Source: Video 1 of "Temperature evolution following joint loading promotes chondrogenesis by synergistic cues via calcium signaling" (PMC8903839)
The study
The authors grow human fetal epiphyseal chondro-progenitor cells in porous hydrogels, apply cyclic compression, a temperature rise like that in a jogging knee, or both, and measure cartilage-related gene expression. They also test what the ion channel TRPV4 and extracellular calcium do in the response, using drugs and a calcium chelator.

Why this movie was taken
It is a pharmacological test of TRPV4 in these cells, without loading or heating. The cells are in flat 2D culture, loaded with the calcium dye Fluo-4 AM (green; brighter when cytosolic calcium rises), and imaged live by spinning disc confocal microscopy in HBSS. The TRPV4 agonist GSK101 (GSK1016790, 10 nM) is delivered during the recording; the text gives about 50-70 s of baseline before delivery. No TRPV4 antagonist is stated for this movie. Single panel, 492 frames; recordings lasted up to 10 min, but the frame interval and scale are not given and no clock is printed.

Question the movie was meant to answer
Does the cells' calcium signal change when the TRPV4 agonist is delivered, and if so in which cells, when and in what pattern?

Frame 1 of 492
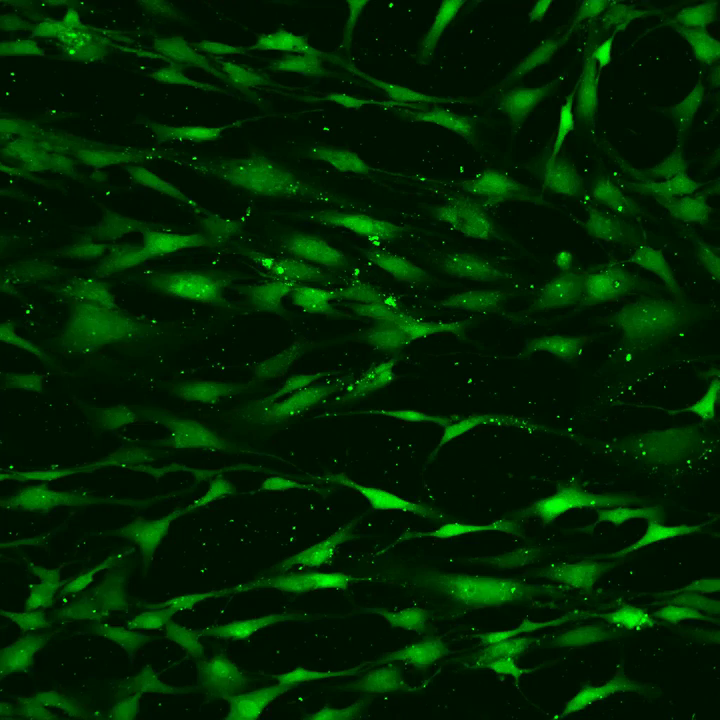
These chondro-progenitors are at what should be their resting state, before the TRPV4 agonist arrives, with cytosolic calcium presumably held low. In animal cells generally, pumps and exchangers keep free calcium near 100 nM against roughly millimolar calcium outside, so opening a cation channel such as TRPV4 lets calcium run down a steep gradient. In chondrocytes, TRPV4 is known to help turn osmotic, mechanical and thermal cues into calcium signals; here GSK101 will open it directly, without load or heat, and release from the endoplasmic reticulum could then amplify the entry.

Spread on a flat surface, the cells have taken a fibroblast-like form, with spindle or stellate bodies and long processes that run roughly parallel and often touch neighbours. Fluo-4 fills cell bodies and nuclear regions at modest, uneven levels. Compact, narrow cells shine brightest, while broad, flat ones are dim; because Fluo-4 is a single-wavelength dye, thickness and loading probably explain much of this, though a few cells could be spontaneously active. Small bright puncta on and between cells are probably compartmentalised dye, vesicles or debris rather than calcium events. One frame cannot establish activity, so each cell's own starting brightness is the reference for any response.

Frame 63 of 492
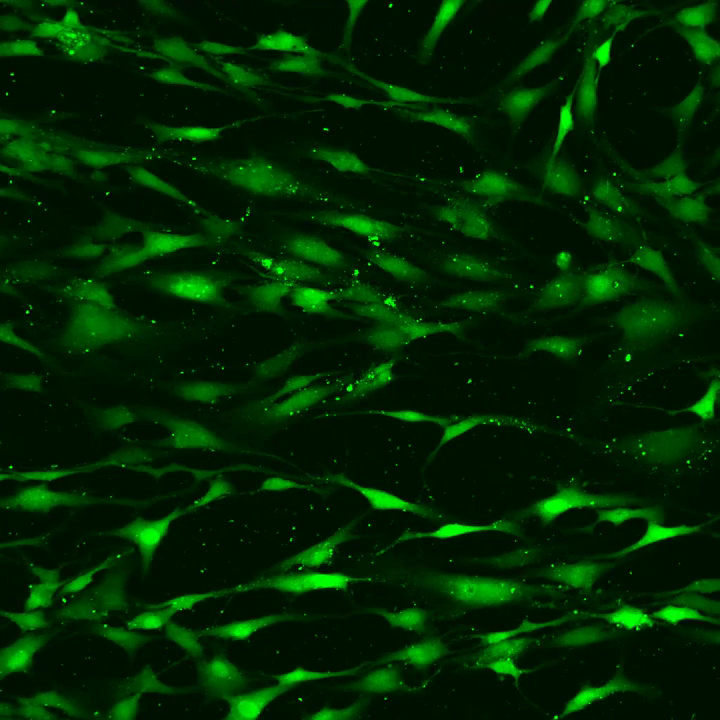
The chondro-progenitor population is not entirely quiet: about half of the cells keep cytosolic calcium within a tenth of its starting level, while nearly as many drift slowly upward, most strongly in the lower left. The clearest is a stellate cell at the edge of a cell-free gap there. Its Fluo-4 signal climbs from the first frames, nearly doubles by 63 and is strongest over the nuclear region, where the cell is thick and calcium can enter through nuclear pores. A spindle cell near the lower right edge rises more abruptly, at frames 16-24, and stays raised, while a compact cell in the central cluster peaks near frame 30 and is already easing.

The sizes and times differ from cell to cell and touching neighbours do not share the steep rises, which argues against a spreading wave. If the recording lasted no more than 10 min, frame 32 falls before about 40 s, earlier than the stated delivery. These rises are therefore probably spontaneous, as is common in other mesenchymal progenitors (PMC5397732), or a reaction to handling or illumination; continuing dye activation could add to the slow drift. They cannot yet be credited to TRPV4 agonism.

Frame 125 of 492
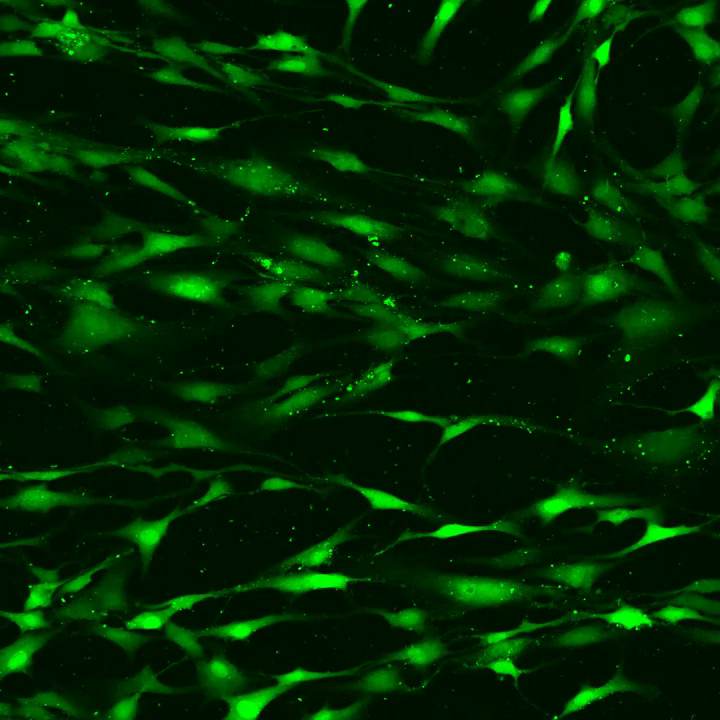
The chondro-progenitor population still shows no abrupt shared calcium rise, but slow gains are more common than isolated events: about one cell in five now sits more than 30% above its first-frame Fluo-4 level, most of them in the left half. Single cells then turn over on their own schedules. The stellate cell beside the lower-left gap peaks around frames 90-100 and loses signal over its nuclear region from about 104, so its rise is a slow transient, not a lasting step. The compact cell in the central cluster keeps falling from its early peak, while a spindle cell below the stellate one climbs to a peak near 112 and another near the upper edge brightens modestly.

Declines beside steady or rising neighbours argue against general bleaching or focus drift as the main cause. Pumps and exchangers probably clear calcium in the fading cells, while small store release or channel entry lifts others. Touching cells do not follow one another, so there is no sign of a wave.

With a recording of 10 min at most, frame 125 falls no later than about 150 s. GSK101 may or may not have arrived, so this shows no recognisable collective TRPV4 response yet, and does not show that the cells are insensitive.

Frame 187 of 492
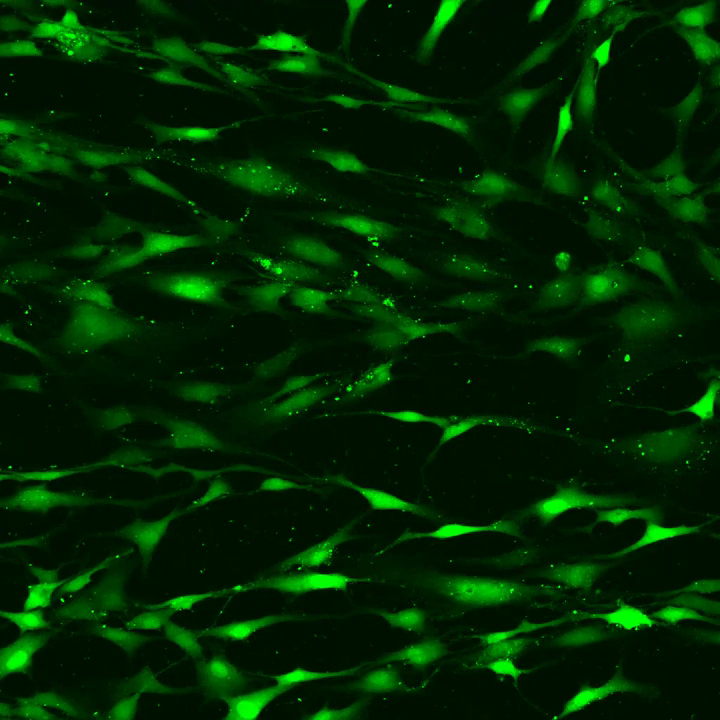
Individual chondro-progenitors are returning toward resting calcium, and the population has still not risen together. The stellate cell beside the lower-left gap continues the decline already noted; by about frame 156 its nuclear region no longer stands out, and it then levels off. The spindle cell below it, which peaked near frame 112, fades gradually from about 135 and is back near its starting Fluo-4 level by 187. A cell in the upper-right cluster also dims. About three-quarters of the cells hold within a tenth of their level, but falls now outnumber rises by more than three to one, so slight dye loss may add to genuine clearance.

A fall that slows to a plateau fits calcium entry or release ending while plasma-membrane pumps, SERCA and perhaps sodium-calcium exchange clear the excess. Their staggered peaks suggest separate transients, probably spontaneous, rather than one shared stimulus.

Frame 187 falls no later than about 230 s, but the delivery frame remains unknown. No collective TRPV4 response is recognisable yet; delayed drug arrival, slow channel activation or weak responsiveness all remain possible.

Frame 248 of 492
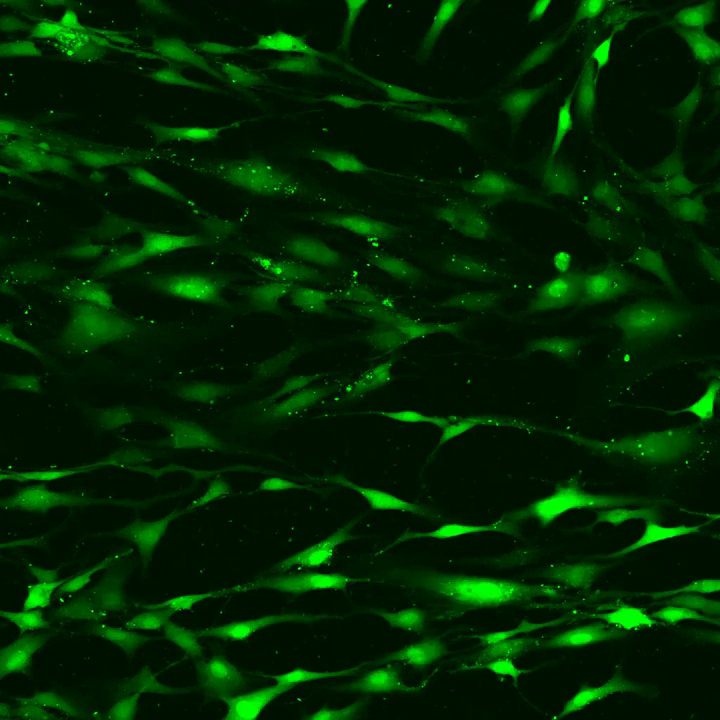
Several chondro-progenitors on the right now raise cytosolic calcium within about 20 frames of one another, the first clustered response in this recording. A broad, flat cell in the lower right leads: its Fluo-4 signal is unchanged at frame 228, surges by frame 238 and has eased slightly by frame 248. A nearby cell below it also jumps by 238. By 248 a spread cell above them, a broad cell near the right edge with its long process, and several cells higher on the right have brightened.

Most upper-left cells stay flat and a few cells elsewhere dim, so a gain or focus change is unlikely. The abrupt, grouped onset fits GSK101 arriving and opening TRPV4, with store release perhaps amplifying entry; the regional bias could reflect uneven drug mixing. Because many cells between the responders stay quiet, a contact-borne wave is less likely, though ATP signalling or coincident spontaneous transients remain possible. Without a marked delivery frame, the drug link is provisional.

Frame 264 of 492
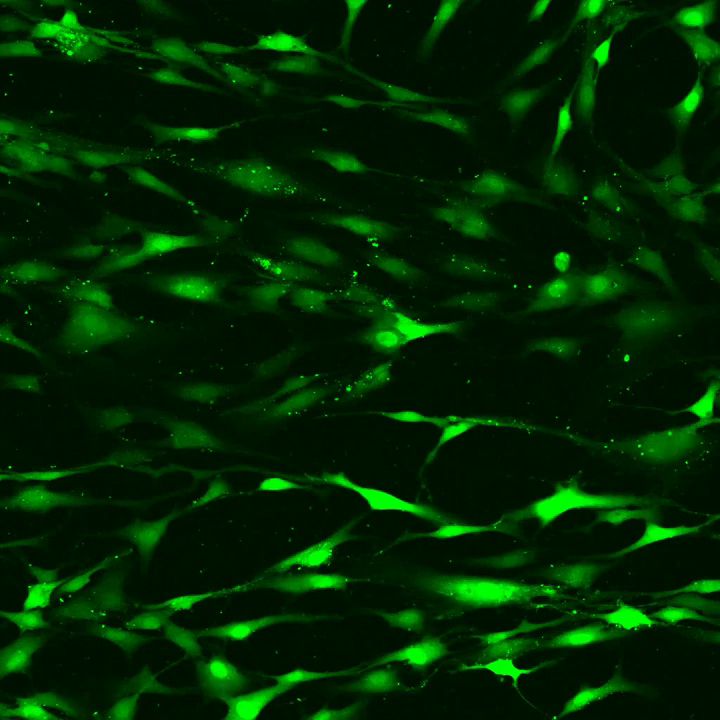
More chondro-progenitors are raising cytosolic calcium, each on its own schedule, so the clustered response is now spreading through the population by recruitment. A spindle cell in the lower centre surges between frames 253 and 256, and Fluo-4 brightens along its processes. A branched cell above it gains more gradually. Two adjoining central cells, still dim at frame 261, jump together by frame 264, as does a cell in the upper right. Meanwhile the early responders in the lower right remain high, while a broad cell farther up on the right dims.

Abrupt rises followed by maintained signal fit TRPV4 entry that crosses a threshold for store release and then continues, though this movie cannot separate the two sources. Different TRPV4 levels or drug arrival times could explain the staggering. The central pair might share a gap-junction or ATP signal, but quiet cells between responders still argue against one continuous wave. New rises in the centre and at the left edge weaken the earlier right-sided bias; many upper-left cells remain flat.

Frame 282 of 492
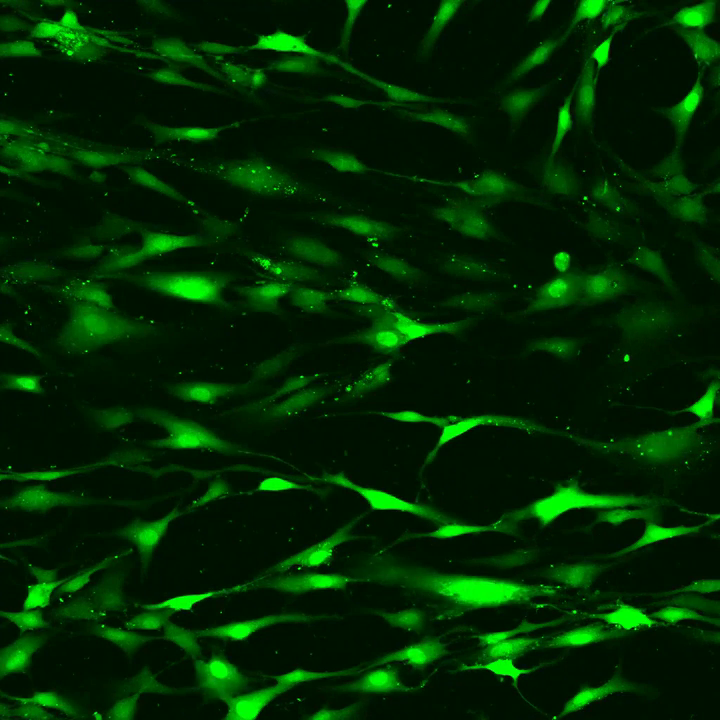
Calcium recruitment has now reached the left-centre of the culture, where chondro-progenitors that had stayed flat switch on one at a time. A thick spindle cell there climbs from about frame 270 and is strongly raised by 276. A cell below it jumps at 271-276, brightest over its nucleus, and a spread cell lower still creeps up from about 274 before surging at 278-280, its thin process filling with Fluo-4 signal. Cells near the upper and left edges also rise, as does the stellate cell beside the lower-left gap, while many earlier lower-right responders stay high.

The broad, flat cell beside this left-centre group does not fire, but it gains about a quarter in signal over frames 260-270 and then pauses, before its neighbours switch on. The top-to-bottom order therefore need not be a travelling wave; slow TRPV4 entry meeting different store-release thresholds could produce it. Sustained signal in early responders fits continuing entry through agonist-held channels. One member of the central pair eases, and a left-edge cell dims, so clearance or channel desensitisation may already limit some cells. The widening recruitment strengthens, but does not prove, the GSK101 link.

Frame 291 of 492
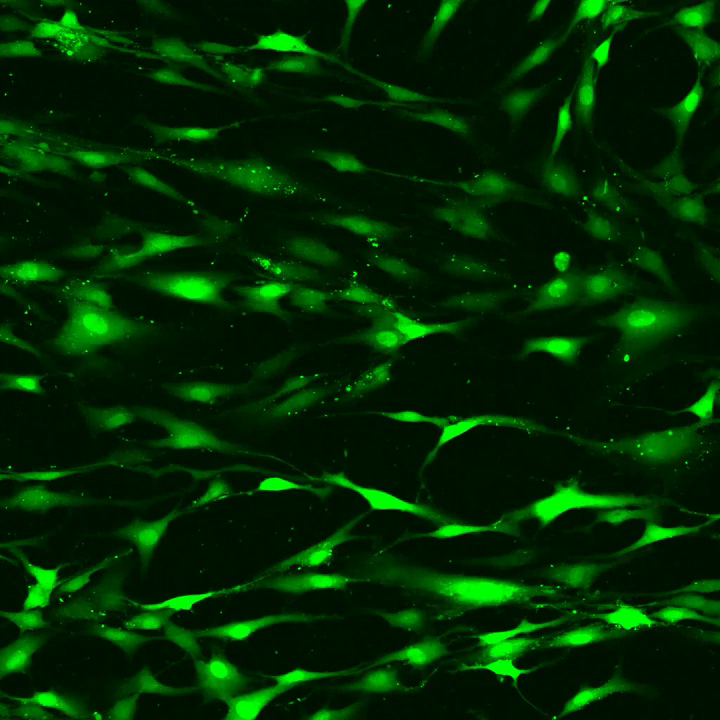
Several chondro-progenitors that had given only small or partial calcium rises now respond much more strongly, in the densest burst of abrupt rises so far. The broad right-centre cell, which rose modestly around frames 238-250 and had cleared by 282, surges again at 284-285, with Fluo-4 brightest over the nucleus, and peaks near 287. The flat cell beside the left-centre group, paused since its partial step around 265, takes off at about 287-291. A left-edge cell whose first rise near 256 had faded fires again at 287. A separate spindle cell to the lower left of the right-centre cell makes its first rise at the same time and is high by 289.

A small rise followed by an abrupt, larger one suggests that TRPV4 entry primes each cell until store release ignites, probably through calcium-sensitive IP3 receptors; in endothelium, GSK101 likewise gives a slow rise followed by fast waves that need internal stores (PMC6692577). ATP could link the right-hand pair, but near-simultaneous firing far across the culture fits independent thresholds under a shared agonist better than one wave. The spread cell below the left-centre group and one in the lower centre ease, so clearance is already outpacing supply there, while many responders stay high.

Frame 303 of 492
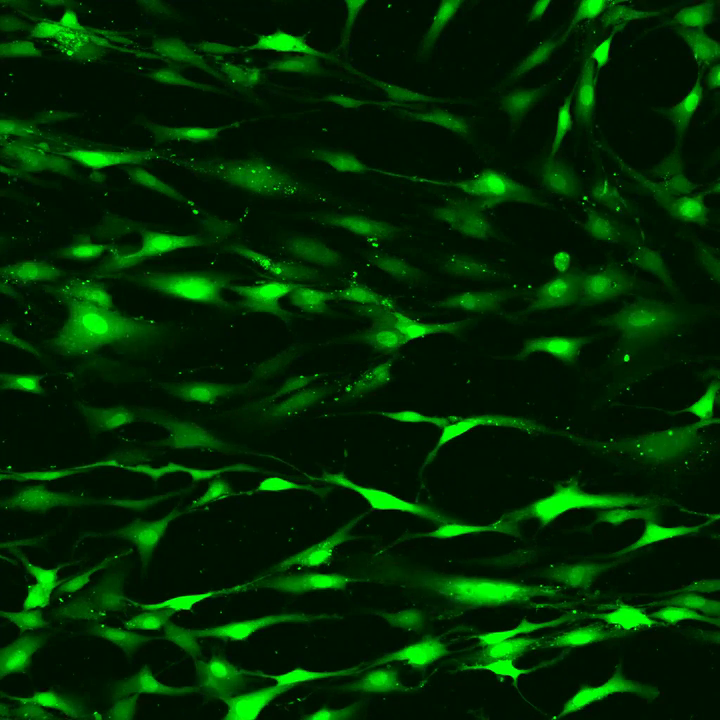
Calcium recruitment now reaches part of the upper-left population that had stayed flat, while other cells already clear their load, so the culture holds cells at different phases of the response. A spindle cell there, already rising at 291, is near its peak by about frame 299, filling its tapered ends with Fluo-4 signal; a small cell above the left-centre group follows at 301-303, and a cell in the upper right jumps at about frame 300. The flat left-centre cell rises further and stays high, strongest over its nucleus.

In contrast, the broad right-centre cell loses most of its recent surge, the right-edge cell with the long process also dims, and the left-edge cell that fired again near 287 is already falling. Many lower-half responders remain raised. Short transients beside plateaus suggest a changing balance in each cell between TRPV4 entry, store release and pumping, possibly with calcium-dependent channel inactivation. Late rises far apart again argue against one wave, and the upper-left responders suggest at least some of those cells were delayed rather than insensitive.

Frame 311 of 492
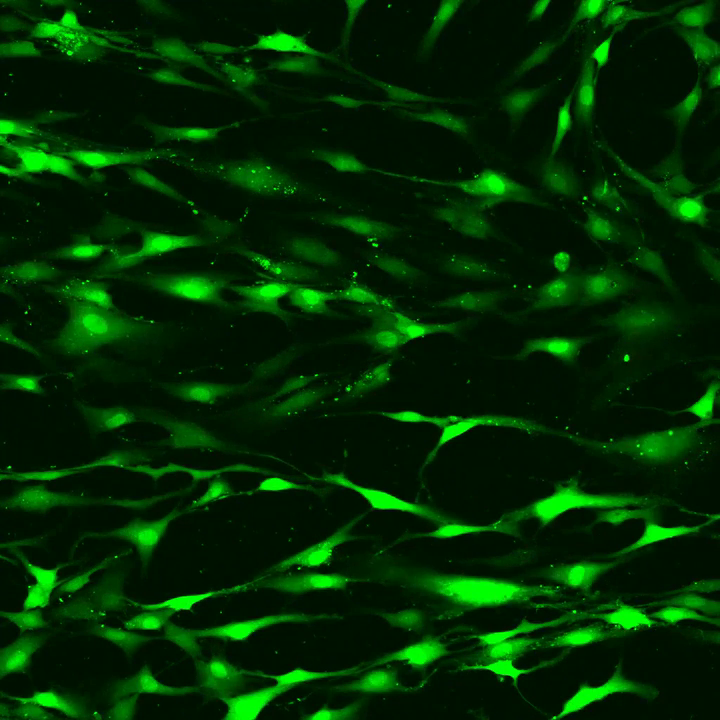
A knot of touching chondro-progenitors at the upper-left edge has now joined the calcium response, cell after cell. Its upper member rises first, from about frame 303; the spread cell below it is still dim at 304, surges by 306 and is near its brightest by 307-308, and the cell adjoining it follows by about 308. This tight, ordered timing makes local coupling, through gap junctions or ATP, more plausible here than in the scattered responders, although shared agonist could explain it too. The adjoining spindle cell cannot test the idea, because its signal is already near the display ceiling.

Other cells gain again from partly raised levels. The broad cell in the lower centre-right climbs strongly, and the right-edge cell with the long process gives its fourth modest pulse since about frame 247, roughly one every 20 frames. Such repeats probably reflect refilled stores discharging again while TRPV4 entry continues, though pulsed entry could do the same. The flat left-centre cell instead slowly loses Fluo-4 signal, as do the broad right-centre cell and a spindle cell in the upper right, so clearance runs alongside recruitment.

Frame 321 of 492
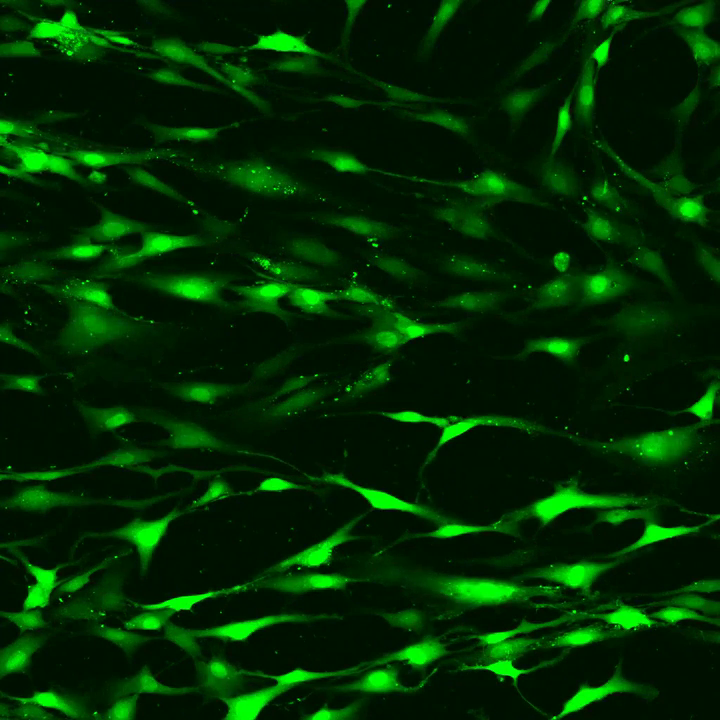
Chondro-progenitors are still entering and leaving the high-calcium state independently, so the culture-wide response is now made of staggered transients as well as plateaus. The stellate cell beside the lower-left gap, active before the clustered response and again near 279, had eased partway; it climbs further from about frame 311 and becomes bright throughout its body and processes. A spread cell above the left-centre group stays dim until about frame 319, then is clearly raised by 321. The right-edge cell with the long process adds a fifth and stronger pulse at about 318-321, and cells along the upper-left edge and one right of centre also gain.

The flat left-centre cell instead falls steadily, its nuclear Fluo-4 signal almost merging with the cytoplasm by 321, and the broad lower centre-right cell eases soon after its latest rise. Extrusion and SERCA uptake probably outpace supply there, perhaps as stores run down or TRPV4 inactivates. The stellate cell's early activity is a caution: GSK101 may be boosting some already excitable cells, or this may be another spontaneous transient.

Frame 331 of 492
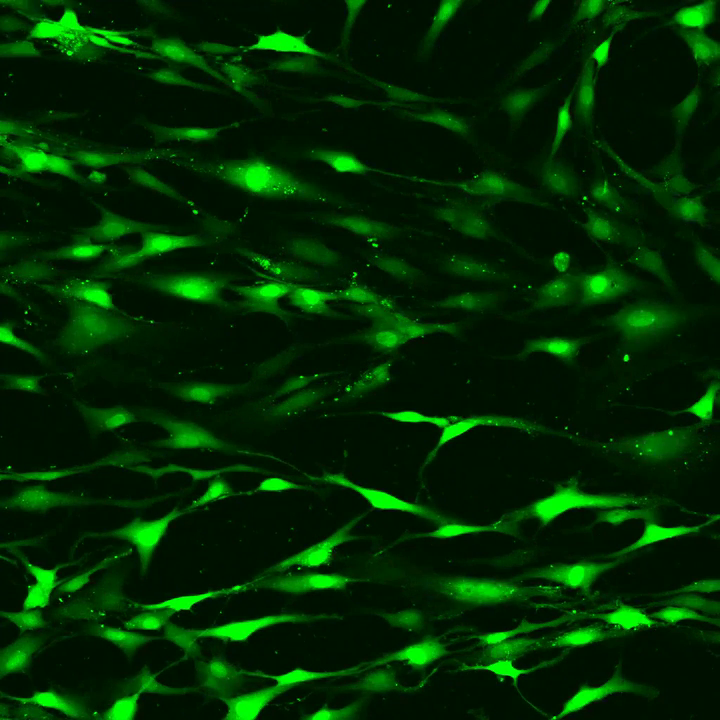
Firing and refiring coincide far apart: a flat upper-left chondro-progenitor makes its first large calcium rise just as a broad cell across the culture repeats one. The granular upper-left cell creeps up from about frame 321, is clearly raised by 326 and holds a strong Fluo-4 signal from 328, greatest over its nucleus. The broad right-centre cell, nearly invisible at 321, is up by 326 in its third rise, after those near 239 and 284. A small creep before the surge fits slow TRPV4 entry priming store release, and the distance between the two favours independent thresholds under a shared agonist over a wave. A cell at the left edge, quiet until now and separate from the one that fell around 303, also rises at 321-326.

The right-edge cell with the long process falls quickly from its peak near 322. The broad lower centre-right cell keeps falling, one of the central pair dims sharply, and part of the upper-left knot declines. Compact lower-half cells mostly stay high, so clearance is cell-specific, probably reflecting different balances of entry, release and pumping.

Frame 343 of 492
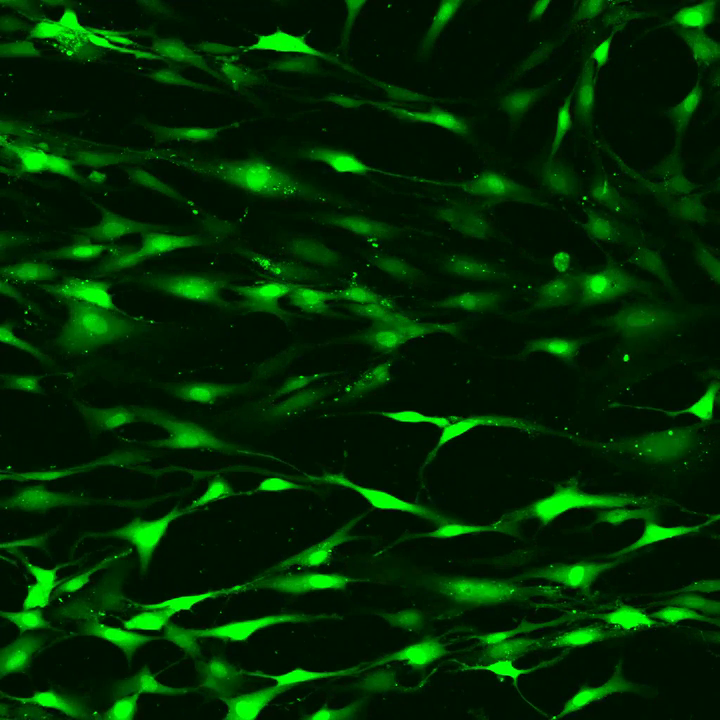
The flat left-centre chondro-progenitor, which had cleared its calcium by frame 321, fires again, so its earlier decline was not lasting TRPV4 shutdown or dye loss. Its Fluo-4 signal stays low through 333, edges up at 335, and by 337 its nucleus stands out again; it peaks near 340 at a moderate level. The granular cell touching it above jumps first, at about 331-334. A lag of about four frames would fit a gap-junction or ATP signal passing between them, but coincidence is possible, and the upper cell's earlier step near 303 had no such partner. A second rise after a quiet gap fits store refilling and renewed release while TRPV4 entry persists.

Elsewhere, a small group at the lower left, a cell at the upper right and two spindle cells in the upper centre-right also gain. The broad right-centre cell that rose around 326 is already fading, as are a cell near the right edge and a thick spindle cell in the left-centre group. Many compact lower-half cells remain high, so recurrent transients and plateaus coexist, with no sign of the population returning to baseline together.

